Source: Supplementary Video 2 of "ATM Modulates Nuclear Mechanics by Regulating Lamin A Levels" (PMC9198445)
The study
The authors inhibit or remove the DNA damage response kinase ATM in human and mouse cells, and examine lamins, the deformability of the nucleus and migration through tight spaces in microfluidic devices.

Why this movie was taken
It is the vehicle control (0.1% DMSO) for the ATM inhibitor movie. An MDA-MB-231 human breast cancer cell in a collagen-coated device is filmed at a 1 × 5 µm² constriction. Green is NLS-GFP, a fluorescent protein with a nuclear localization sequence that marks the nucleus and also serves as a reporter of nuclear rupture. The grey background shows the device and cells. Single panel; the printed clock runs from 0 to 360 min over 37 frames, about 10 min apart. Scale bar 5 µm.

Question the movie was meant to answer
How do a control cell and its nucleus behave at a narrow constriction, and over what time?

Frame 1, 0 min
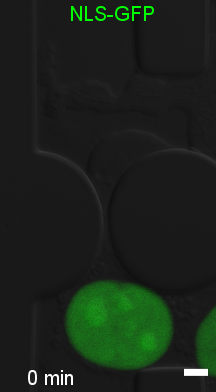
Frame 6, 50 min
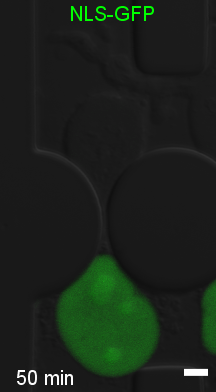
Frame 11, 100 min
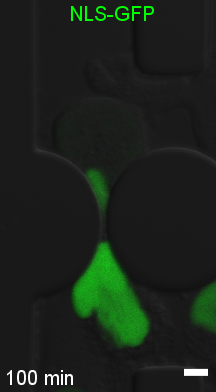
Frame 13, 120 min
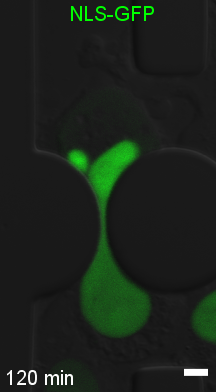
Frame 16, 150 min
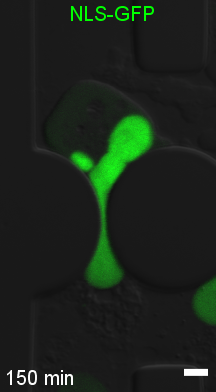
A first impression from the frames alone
The nucleus collapses and brightens as it leaks, then smooths out again as the leak subsides. Seen: between 70 and 90 min the trailing nucleus shrinks in projection, brightens and buckles into two lobes while reporter is in the far cytoplasm. By 110-120 min, as the cytoplasmic signal has fallen, the body is smooth and dimmer, with no folds. Inference: the nucleus may behave as a pressurised shell that deflates at rupture and refills on resealing, with deflation allowing the main body to thread through at 110 min. The brightening is a puzzle: a breach should expel fluid and freely dissolved reporter together and so should not concentrate it. Thickening in z after loss of flattening, solvent loss across an intact envelope, or reporter retained on chromatin would fit better.

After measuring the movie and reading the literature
Nucleus folds and brightens during a small leak
In one filmed cancer cell, the nucleus jammed at a narrow gap leaked slightly while its outline shrank by almost half and folded, yet its total fluorescence changed little, which fits a flat nucleus becoming taller better than one emptying through a hole; its height was never measured.

Height and volume, which would settle the question, were not imaged and cannot be recovered from these files. Everything concerns one leaking nucleus and one collapse.

Seen: a control breast cancer cell presses its nucleus against a 1 µm gap. Between 60 and 90 min the outline shrinks 44%, the trailing body brightens about 80% and buckles into two lobes; by 120 min it is smooth and dim. Reporter enters the leading cytoplasm from 60-70 min. The leak eases by only 23%, then doubles at 130-150 min.

The first reader proposed a pressurised shell deflating through the breach. Simple outflow predicts large loss of reporter or, in a thin optical section, no brightening. Instead total nuclear signal falls 4% and mean rises 72%. That total is not exact: it drifts 14% without a leak, jumps 15% once and rises 60% by the end. Even so, a 44% loss is a poor fit. Another cell in Figure 5B shows a massive leak with a dim nucleus.

The better reading, untested, is a flat nucleus becoming taller and folded. Area and brightness moved oppositely in 6 of 6 steps at 0-60 min, essentially before the leak, and in 34 of 36 overall. Front and rear of one connected nucleus differ more than twofold in brightness, which free diffusion should erase. In Video 3 the one transiting nucleus starts two-lobed and smooths without detected leak, so a fold does not require one.

Some results went against this. Nucleolar contrast tracks area in frames 1-9 (p = 0.02) but not over 1-13 (p = 0.11), and is lowest at 20 min rather than at maximal collapse. Video 3 gives no significant area-brightness relation. Leak precedes most of the shrinkage, so rupture may be the trigger; a cell contraction could equally cause both (by eye). Loss of water with reporter retained remains possible. Confocal pinholes are stated in Methods, so full height may not have been collected.

The source shows the fold in Figure 5A without comment in the passages read; Figure 4 and the supplement do not address it. The ideas are known: rounding flat nuclei wrinkles them at constant volume, and rupture can reduce volume and permit passage. What remains is a caution from one cell: mean NLS-GFP can rise during a leak, where a published detector looks for a fall relative to H2B.

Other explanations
1. Outflow of nucleoplasm and reporter through the breach (the reader's deflating shell) as the main cause of area loss: about 8%. FOR: leak comes first; folds then smooths (1 event); rupture with volume loss is accepted in a review. AGAINST: it predicts about 44% reporter loss if the whole height is collected, or unchanged mean brightness if a thin section is; observed are -4% (about ±15%) and +72% in mean. The larger second leak has a smooth trailing body, though much of the nucleus had passed by then.

2. Water loss with reporter kept inside: about 25%. FOR: also conserves the integral and raises concentration; explains brightening in a thin optical section. AGAINST: needs refilling within 30 min; lasting front-rear brightness differences suggest thickness matters; similar, smaller changes occur without leak. Not separable from height here. A mixture with thickening is possible.

3. Focus, section position or display change as main cause: about 8%. FOR: total drifts by 14-60%, nucleolar contrast varies. AGAINST: neighbour stable at 60-66; two lobes cannot come from display; opposite changes in 34 of 36 steps.

4. Reporter held on chromatin: about 4%. FOR: little loss. AGAINST: nucleoli are the bright structures and cytoplasmic signal appears and clears.

CAUSE OF THE SHAPE CHANGE: rupture first or whole-cell contraction is undecided. Leading cytoplasm narrows by eye at 70-80 min; not measured.

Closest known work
Nearest opened: PMC12910434 (relevant passages). Rounding of flat endothelial nuclei wrinkles the lamina with volume and surface area unchanged, from confocal images. Same: flat-smooth against tall-wrinkled. Differs: endothelial cells, no constriction, no leak.

PMC10308086 (passages): same principle, in spread cells and a model; wrinkles smooth on flattening.

PMC12867410 (passages): review; rupture 'reduces the nuclear volume at constant area' and permits transit, with a schematic from McKee et al. 2025 (not opened). Same as the reader's deflation idea. Differs: no reporter bookkeeping in what I read.

PMC11338266 (passages): reversible nuclear volume loss up to 11% on entering channels. Differs: smaller, not linked to rupture in those passages.

PMC5896979 (passages): detects rupture by falling mean NLS-GFP relative to H2B. Differs: raw mean rises here during a leak.

PMC8928808 (passages): pressure changes on rupture must be measured, not inferred from volume.

PMC4833568 (Denais 2016): tried, unavailable.

Left as new: only that in 1 cell the outline nearly halves with little reporter loss during a leak, and the raw mean rises. I found no paper reporting that combination in 10 or fewer searches.

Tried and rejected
- Lamp or display scaling: neighbour stable at 60-66.
- Saturation: none in frames 1-13; up to 8% of pixels at frame 24, so later values are less reliable.
- Threshold: 15, 25, 40 agree.
- Halo as false leak: signal persists more than 12 px from the nucleus.
- Gamma: total 0.80-1.23, never 0.56.
- Edge profiles to judge section thickness: inconclusive.
- Nucleolar contrast as a thickness test: supports in frames 1-9, not significant over 1-13.
- Video 3 as a brightness test: area near 3000 px, slope not significant. Its front is dimmer than its rear (153 against 203 at frame 10), but narrowness and up to 8% saturation blur this.
- Exact conservation of total signal: rejected, drifts of 14-60%.
- Rear leak: not detected, but low values are clipped to zero.

